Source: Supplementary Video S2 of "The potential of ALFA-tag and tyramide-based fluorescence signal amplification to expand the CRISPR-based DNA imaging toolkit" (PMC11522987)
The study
The authors develop CRISPR-based DNA imaging using catalytically inactive Cas9 (dCas9) fused to copies of a short peptide, the ALFA-tag, which a nanobody (NbALFA) binds. They test it on fixed nuclei and chromosomes, and in living leaf cells of Nicotiana benthamiana.

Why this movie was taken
It belongs to the live-cell tests. Leaves were co-infiltrated with Agrobacterium carrying two constructs and imaged about 48 h later: dCas9 fused to three eGFPs and six ALFA-tags, with a guide RNA designed against telomere repeats, and mRuby fused to NbALFA. Three stacked panels show the same field, a leaf nucleus: top, mRuby–NbALFA (red); middle, dCas9–3×eGFP–ALFA-tag (green); bottom, merge. Confocal imaging, Z-stacks recorded every 30 s; 30 frames, printed clock 0 to 14 min. Scale bar 5 µm.

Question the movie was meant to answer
In a living leaf cell, where are the dCas9 and nanobody signals found, how do their distributions compare, and what happens to them over time?

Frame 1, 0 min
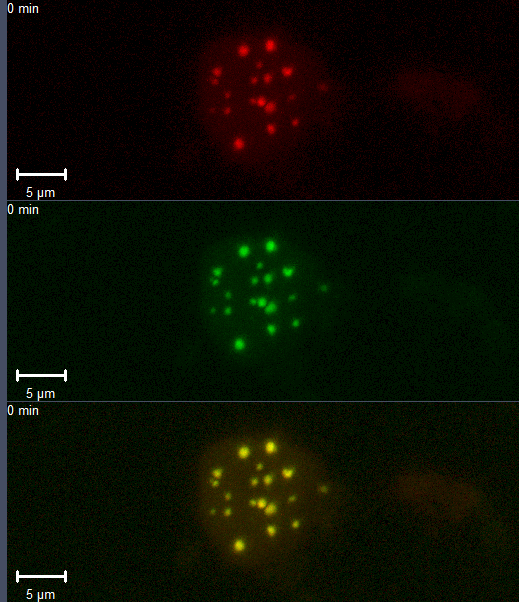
This is an interphase nucleus in a living *N. benthamiana* leaf cell, whose chromosome ends carry long tandem telomere repeats. The guide RNA leads dCas9 to these repeats, where it binds without cutting, and the array lets many complexes sit side by side. Each dCas9 carries three eGFPs and six ALFA-tags, so the mRuby–NbALFA nanobody can dock onto it and report the same site independently. The movie probes whether the nanobody finds its tag in living cells, and whether the labelled telomeres move or lose signal over 14 minutes.

At the start the system is already assembled: about 20 foci lie scattered through a nucleus roughly 13 µm across, and essentially every dCas9 focus has a matching mRuby focus. The nanobody is therefore most likely concentrated by telomere-bound dCas9, although matching positions alone do not exclude eGFP light leaking into the mRuby channel. The species has 38 chromosomes, hence 76 ends before replication, and earlier telomere-guided dCas9 gave about 27 foci per leaf nucleus [PMC5599988]; some foci probably combine neighbouring telomeres, while weakly labelled ends may go undetected. Uneven brightness could reflect clustering, array length or depth.

A nucleoplasmic haze, more evident for mRuby, probably contains unbound nanobody plus nanobody on freely diffusing dCas9. The faint patch outside the nucleus has no foci; cytoplasmic nanobody or plastid autofluorescence could explain it.

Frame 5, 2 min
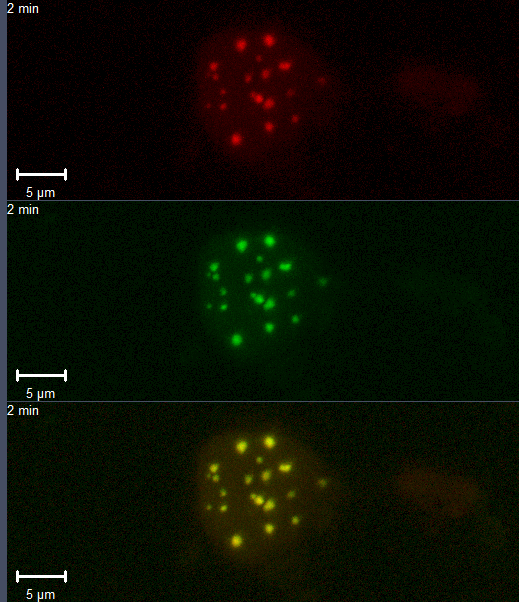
The telomeres keep their overall arrangement while the nucleus drifts slightly. Nearly all foci shift about 0.5 µm toward the top, but the faint patch outside the nucleus shifts about 0.3 µm the same way. Much of this motion is therefore probably drift of the leaf or stage, leaving at most about 0.2 µm for the nucleus moving within its cell, too little to call transport.

Within this shared motion, individual chromosome ends also shift by a few tenths of a micrometre. One mid-nuclear focus separates from its neighbour, their spacing growing from roughly 1.4 to 1.8 µm, as expected if chromatin lets telomeres jiggle locally but tethers them. Nuclear rotation or deformation could contribute. Near one edge, a small dCas9 spot is more clearly resolved beside a pair of foci, and another focus looks more clearly double, supporting the idea that some foci contain several telomeres.

mRuby–NbALFA follows dCas9 through these movements, so the nanobody remains concentrated on its moving target. dCas9 brightness is unchanged, while mRuby at the same foci is already about 6% weaker, a small loss that could be bleaching.

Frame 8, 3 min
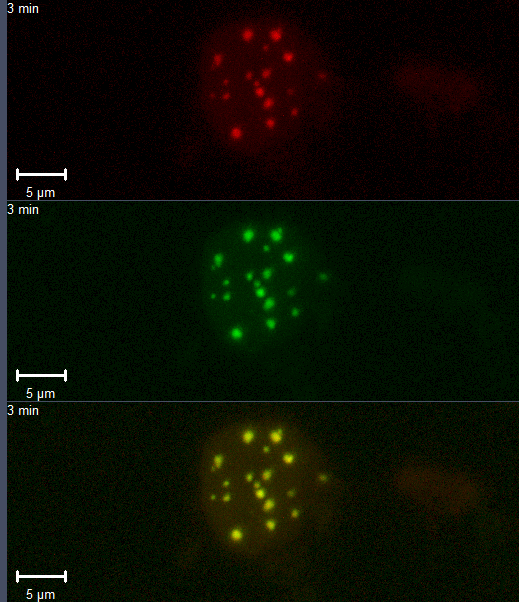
The nucleus keeps drifting and now seems to roll as well, because the telomeres no longer shift by equal amounts. Those along the upper and left periphery advance by about 1 µm, the lowest bright one by about 0.6 µm, and several mid-nuclear ones hardly move. The top ones also shift sideways by about 0.7 µm while the lowest does not, so some turning or deformation may accompany the roll. If this view projects the Z-stack, as is likely, foci on opposite nuclear faces would shift differently during a roll; regarded as one rigid body, the telomeres fit a tilt of roughly 6° since 2 min. The patch outside moves about 0.3 µm toward the top, so field drift supplies part of the shared motion but cannot make neighbours move unequally.

Neighbouring telomeres therefore change their apparent relationships. A small mid-nuclear focus swings around its brighter partner, a side-by-side doublet becomes compact, and one of the bright top foci reveals a small companion. These probably reflect viewing angle plus local motion, not telomere fusion or splitting; likewise, the earlier spacing increase need not have been purely local chromatin movement.

mRuby–NbALFA tracks dCas9 through these rearrangements. Its foci have lost about 9% of their starting contrast, while dCas9 has lost none.

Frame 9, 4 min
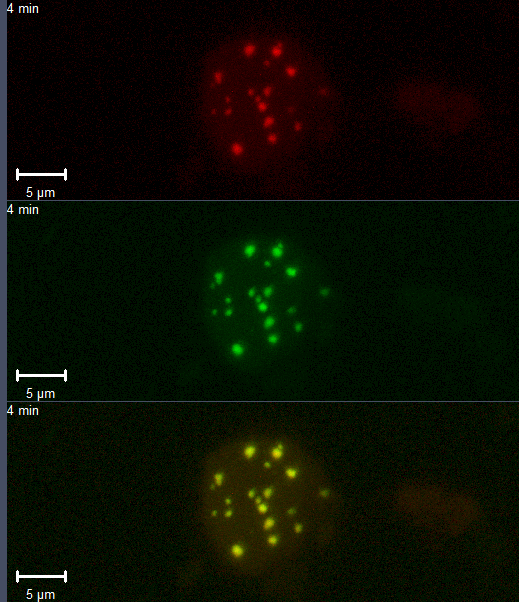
The whole field, rather than the nucleus alone, accounts for most of this interval's movement. The telomeres shift roughly 1.5 to 1.9 µm in nearly the same direction, and the faint patch outside the nucleus moves by about as much. Drift of the leaf or stage is therefore the likeliest explanation, and this step is no evidence for cytoskeletal transport; the unequal telomere movements before it still suggest that the nucleus had been rolling.

Once the common shift is discounted, telomeres change position relative to each other by only a few tenths of a micrometre. Two bright mid-nuclear foci separate from about 1.5 to 1.7 µm, a small pair near the left edge draws slightly closer, and the companion of a bright top focus is better resolved. Several telomeres that lagged during the earlier roll again lag behind the upper ones once drift is removed, so a little further rolling probably explains most of this, with constrained chromatin motion adding to it.

mRuby–NbALFA still marks the dCas9 sites, but its foci are about 10% weaker than at the start while dCas9 is unchanged. Loss of focus would dim both labels, so mRuby itself is probably fading.

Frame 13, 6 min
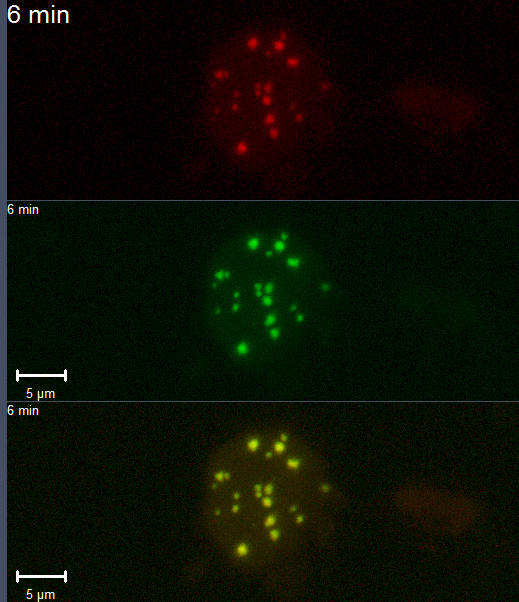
The nucleus is moving and probably rolling inside the cell again: its telomeres shift by different amounts, from about 0.2 to 1 µm, while the patch outside stays nearly still. Two small foci left of the nuclear centre move about 0.9 µm inward, whereas a third, roughly 1.4 µm from them, moves only about 0.35 µm. Foci on the opposite side mainly move toward the top. Differences this large between close neighbours suggest telomeres at different depths, though local chromatin motion could add to them.

In the central cluster, one focus closes on its neighbour from about 1.7 to 1.1 µm over successive frames. Elsewhere the top companion separates further. The upper-left focus resolves into two spots about 0.75 µm apart: the smaller one, seen below its bright partner at the start, has passed across it in projection and now lies on its inner side. Passing like this fits two separate telomeres at different depths in a rolling nucleus, not a focus splitting.

mRuby–NbALFA marks both members of the newly resolved pairs, so the nanobody reports individual sites within composite foci. dCas9 shows no loss, whereas mRuby at the foci has slipped to about 85% of its starting contrast.

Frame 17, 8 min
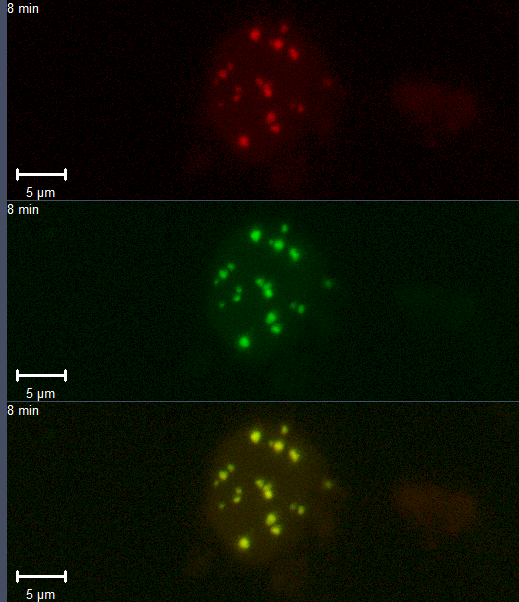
The nucleus continues to roll inside the cell, and this interval gives the strongest case for it so far. Some telomeres move 0.7 to 1.2 µm toward the top, while close neighbours interspersed among them move only 0.2–0.3 µm and a few fall between. The patch outside shifts by perhaps 0.2 µm. A rotating nucleus would do this if the slow and fast telomeres lie at different depths; independent chromatin motion would not readily coordinate such distant chromosome ends. Treated as one rigid body, the telomeres have tilted by roughly 20–25° since the start.

The changes in spacing build up progressively. The left-of-centre pair closes from roughly 1.3 to 0.9 µm, and two bright central foci from 1.3 to 0.7 µm. Two small central foci merge into one, probably by overlapping in projection, while the upper-left pair opens from 0.75 to 1.1 µm. Fewer resolved spots therefore need not mean lost telomeres.

mRuby–NbALFA keeps matching dCas9. Bright and faint mRuby foci alike have lost about a fifth of their starting contrast, in small steady decrements, whereas dCas9 shows no clear loss. That pattern suggests gradual bleaching of mRuby, not focus or noise, and argues that the mRuby foci are not eGFP leaking between channels.

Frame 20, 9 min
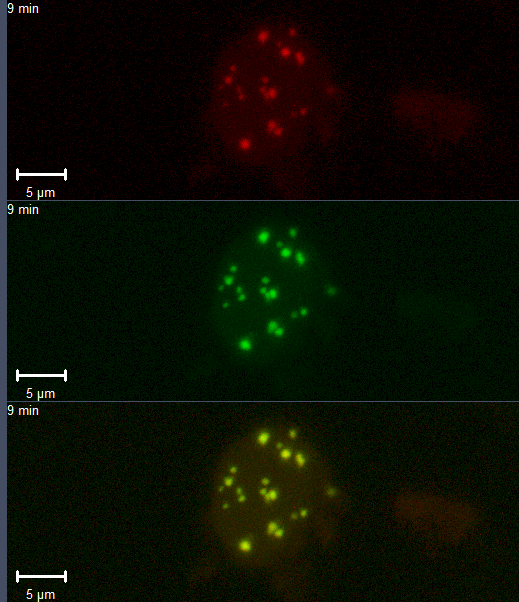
The nucleus keeps rolling, and then the whole field drifts. During the last 30 s, telomeres and the outside patch all shift by about 0.8–1 µm in the same direction with spacing largely preserved, so that step says little about the nucleus itself. Before it, neighbouring chromosome ends again move by unequal amounts, continuing the earlier trend; the rigid-body tilt has now reached roughly 30°. Upper telomeres also move sideways by about 0.8 µm while the lowest moves barely 0.1 µm, which suggests some in-plane turning or deformation as well.

In the central cluster, the two small foci that had merged separate again, supporting overlap in projection rather than fusion. At the same time two brighter neighbours merge and pass each other, one swinging round beneath its partner. The top companion opens from about 1.7 to 2.2 µm from its bright partner; another small focus, which began well below that partner, has slid past it and now sits about 1 µm to its other side. A bright lower pair closes from about 1.25 to 0.9 µm. Spots appear and merge without evident dCas9 loss.

mRuby–NbALFA follows these rearrangements, including the reopened cluster. Its foci have faded to about three-quarters of their starting contrast.

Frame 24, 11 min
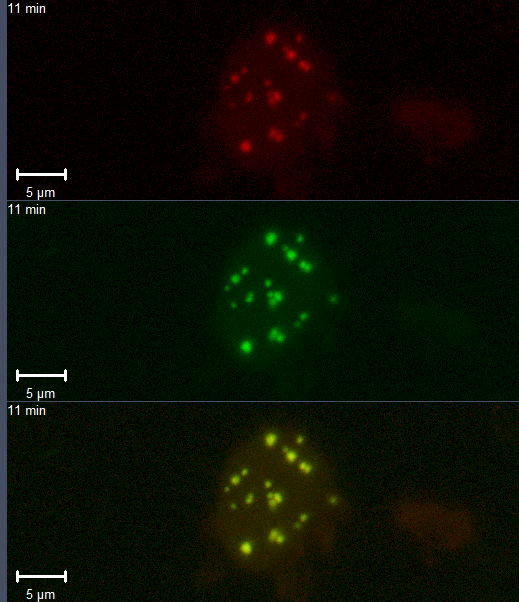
The nucleus now turns in the image plane more than it rolls, firming up the turning suspected at 9 min. Telomeres at the top move sideways by about 0.7 µm while the lowest barely does. Before a late field drift, those on the left rise 0.8–0.9 µm while those on the far right rise by no more than about 0.2 µm: together, a clockwise turn of roughly 3–4°. The drift, in the last 30 s, carries telomeres and the outside patch about 0.8 µm together. Rolling has slowed, adding only a few degrees of tilt.

The turn cannot explain every neighbour change. The left-of-centre pair closes from about 0.85 to 0.5 µm and swings round, the doublet near the upper right opens side by side, and a lower-right pair tilts the opposite way at nearly constant spacing. Residual rolling, with telomeres at different depths, probably explains part of this; local chromatin motion or nuclear deformation may add to it.

The four central telomeres are now clearly resolved, the two brighter ones having exchanged places in projection, and dCas9 shows no clear loss. mRuby–NbALFA still matches it, but mRuby at bright and faint foci alike is down by more than a quarter since the start, as steady bleaching would produce.

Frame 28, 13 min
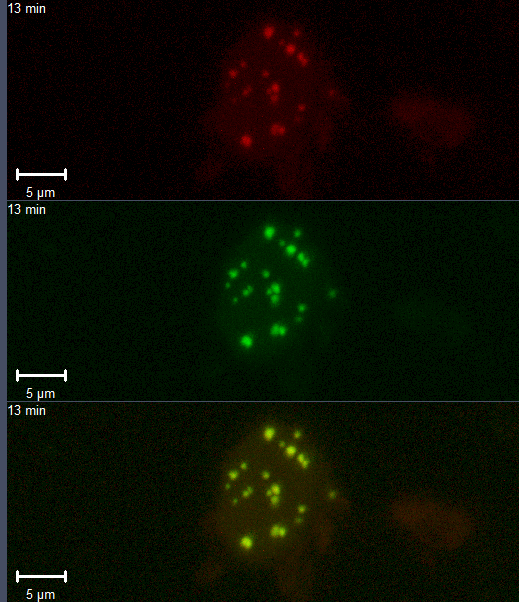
The nucleus still shifts toward the top, but its rolling has nearly died away and the clockwise turn in the image plane has stopped. The small focus above the central cluster and the cluster's upper-right member shift 0.8–1 µm, while others in or near the cluster shift only 0.3–0.5 µm, yet most telomeres elsewhere move a similar 0.5–0.7 µm and the overall tilt grows by only a degree or two. The outside patch moves about 0.15–0.2 µm toward the top, less than most telomeres, so field drift alone is unlikely.

The left-of-centre pair nearly merges and then reopens, tilted more shallowly and about 0.6 µm apart. Two telomeres crossing in projection would look like this, which argues against lasting fusion. The upper-right doublet turns clockwise while the bright lower pair turns the opposite way. With so little rolling left, local chromatin motion or deformation of the nucleus probably contributes more here than before.

dCas9 shows no clear loss. mRuby–NbALFA still marks the resolved sites, but its foci have fallen to about two-thirds of their starting contrast and the faint ones on the left are almost lost in the haze. Since dCas9 persists there, mRuby has faded at telomeres that are still labelled.

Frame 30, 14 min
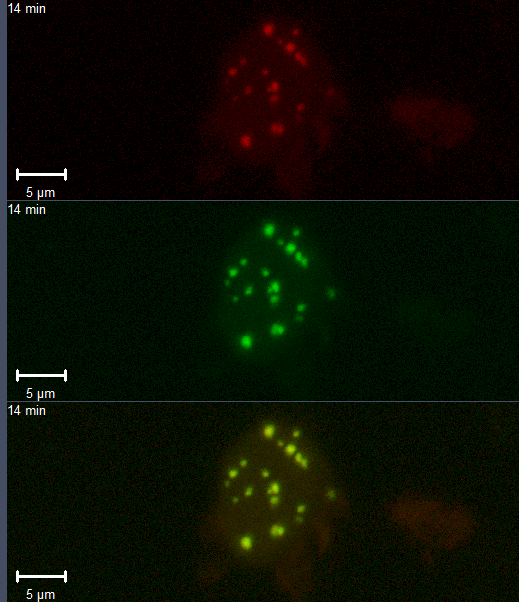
The nucleus nearly comes to rest within the cell. Most telomeres move only 0.1–0.3 µm, the upper and left ones mostly toward the top while the lowest hardly moves, and no further tilt is evident.

Small spacing changes remain: the left-of-centre pair merges again into one slightly elongated focus, and the bright lower pair closes from about 0.7 to 0.55 µm. The left-of-centre pair's repeated merging and reopening fits telomeres passing in projection, with local chromatin motion possibly adding to it, better than lasting fusion.

dCas9 still marks about 20 foci at nearly their starting brightness, so telomere labelling has been maintained for 14 minutes. This agrees with earlier bleaching-recovery work in this species, where telomere-bound dCas9 showed no significant exchange over 30 min [PMC5599988].

mRuby–NbALFA remains at the brighter dCas9 sites, but its foci have lost about a third of their starting contrast and the faintest blend into the haze. Bleaching is the likelier cause: the loss has been steady, the nucleoplasmic mRuby haze has fallen too instead of gaining released nanobody, and NbALFA binds its tag with an affinity of about 26 pM and very slow release in vitro [PMC6764986]. The movie does not measure binding, so some dissociation cannot be excluded.

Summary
A guide RNA brings dCas9 to the telomere repeats of a living leaf nucleus, and mRuby–NbALFA docks onto the ALFA-tags that dCas9 carries. At 0 min this complex is already in place, with about 20 dCas9 foci, nearly all matched by mRuby, over a nucleoplasmic haze stronger for mRuby. Up to 2 min much of the small movement is field drift. Between 2 and 9 min the nucleus rolls by roughly 30° (about 4° per minute), since neighbouring telomeres move unequally while a patch outside moves little. The steps ending at 4, 9 and 11 min include whole-field drift. Between 9 and 11 min rolling slows and the nucleus turns clockwise in the image plane by roughly 3–4°, then it nearly rests by 14 min. Close pairs open, close or pass each other, mostly through changing viewing angle plus small local chromatin motion or deformation. dCas9 still marks about 20 foci at nearly unchanged brightness; mRuby foci dim steadily from the start and lose about a third of their contrast.

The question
Both labels concentrate at the same nuclear foci, consistent with telomeres, and mRuby–NbALFA follows dCas9 through every rearrangement (0, 3, 8, 11 and 14 min). The nanobody differs in having more diffuse nuclear signal, and possibly some outside the nucleus. Over 14 minutes dCas9 foci keep about 95% of their contrast, whereas mRuby foci decline smoothly to about two-thirds, bright and faint alike, and the faintest blend into the haze. This separate fading argues against eGFP leakage as the source of the mRuby foci. Focus cannot explain a loss in one label only. Bleaching is the likeliest cause, because the nucleoplasmic mRuby also falls and NbALFA binds its tag at about 26 pM [PMC6764986], but binding was not measured here. Telomere identity and tag-dependent binding rest on the design, since this movie shows no control without guide or tag.

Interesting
First, the nucleus rolls without large relocation. The telomere tracks fit one rigid body turning in depth to within about 0.17 µm, against 0.7 µm for turning in the image plane alone, so I am confident of rolling. Whole leaf nuclei in this species have been seen to move in three dimensions [PMC5599988], while the nucleus in the study's other live movie hardly rearranges, so rolling is not constant. Actin–myosin or cytoplasmic streaming could drive it; the cause is a guess. Three-dimensional tracking with a nuclear-envelope marker, with and without latrunculin, would test it.

Second, as nuclear mRuby fades, the patch outside the nucleus grows about 25% brighter in the same channel, and faint material becomes more apparent beside the nucleus's lower end by 8–14 min. The patch may be autofluorescent plastids or cytoplasm moving into view; nanobody leaving the nucleus is possible but less likely. Confidence is low. Photobleaching recovery on single foci, changed laser dose and an uninfiltrated leaf would help.

Third, about 20 foci represent at least 76 expected chromosome ends, and several foci resolve into pairs. Telomeres may cluster, or short arrays may escape detection; earlier telomere FISH on transformed nuclei found about 35 signals where dCas9 showed about 27 [PMC5599988], so both may apply. I am confident that some foci are composite, but not that telomeres associate stably. Super-resolution imaging, or telomere FISH on the same nuclei after fixation, could distinguish these.

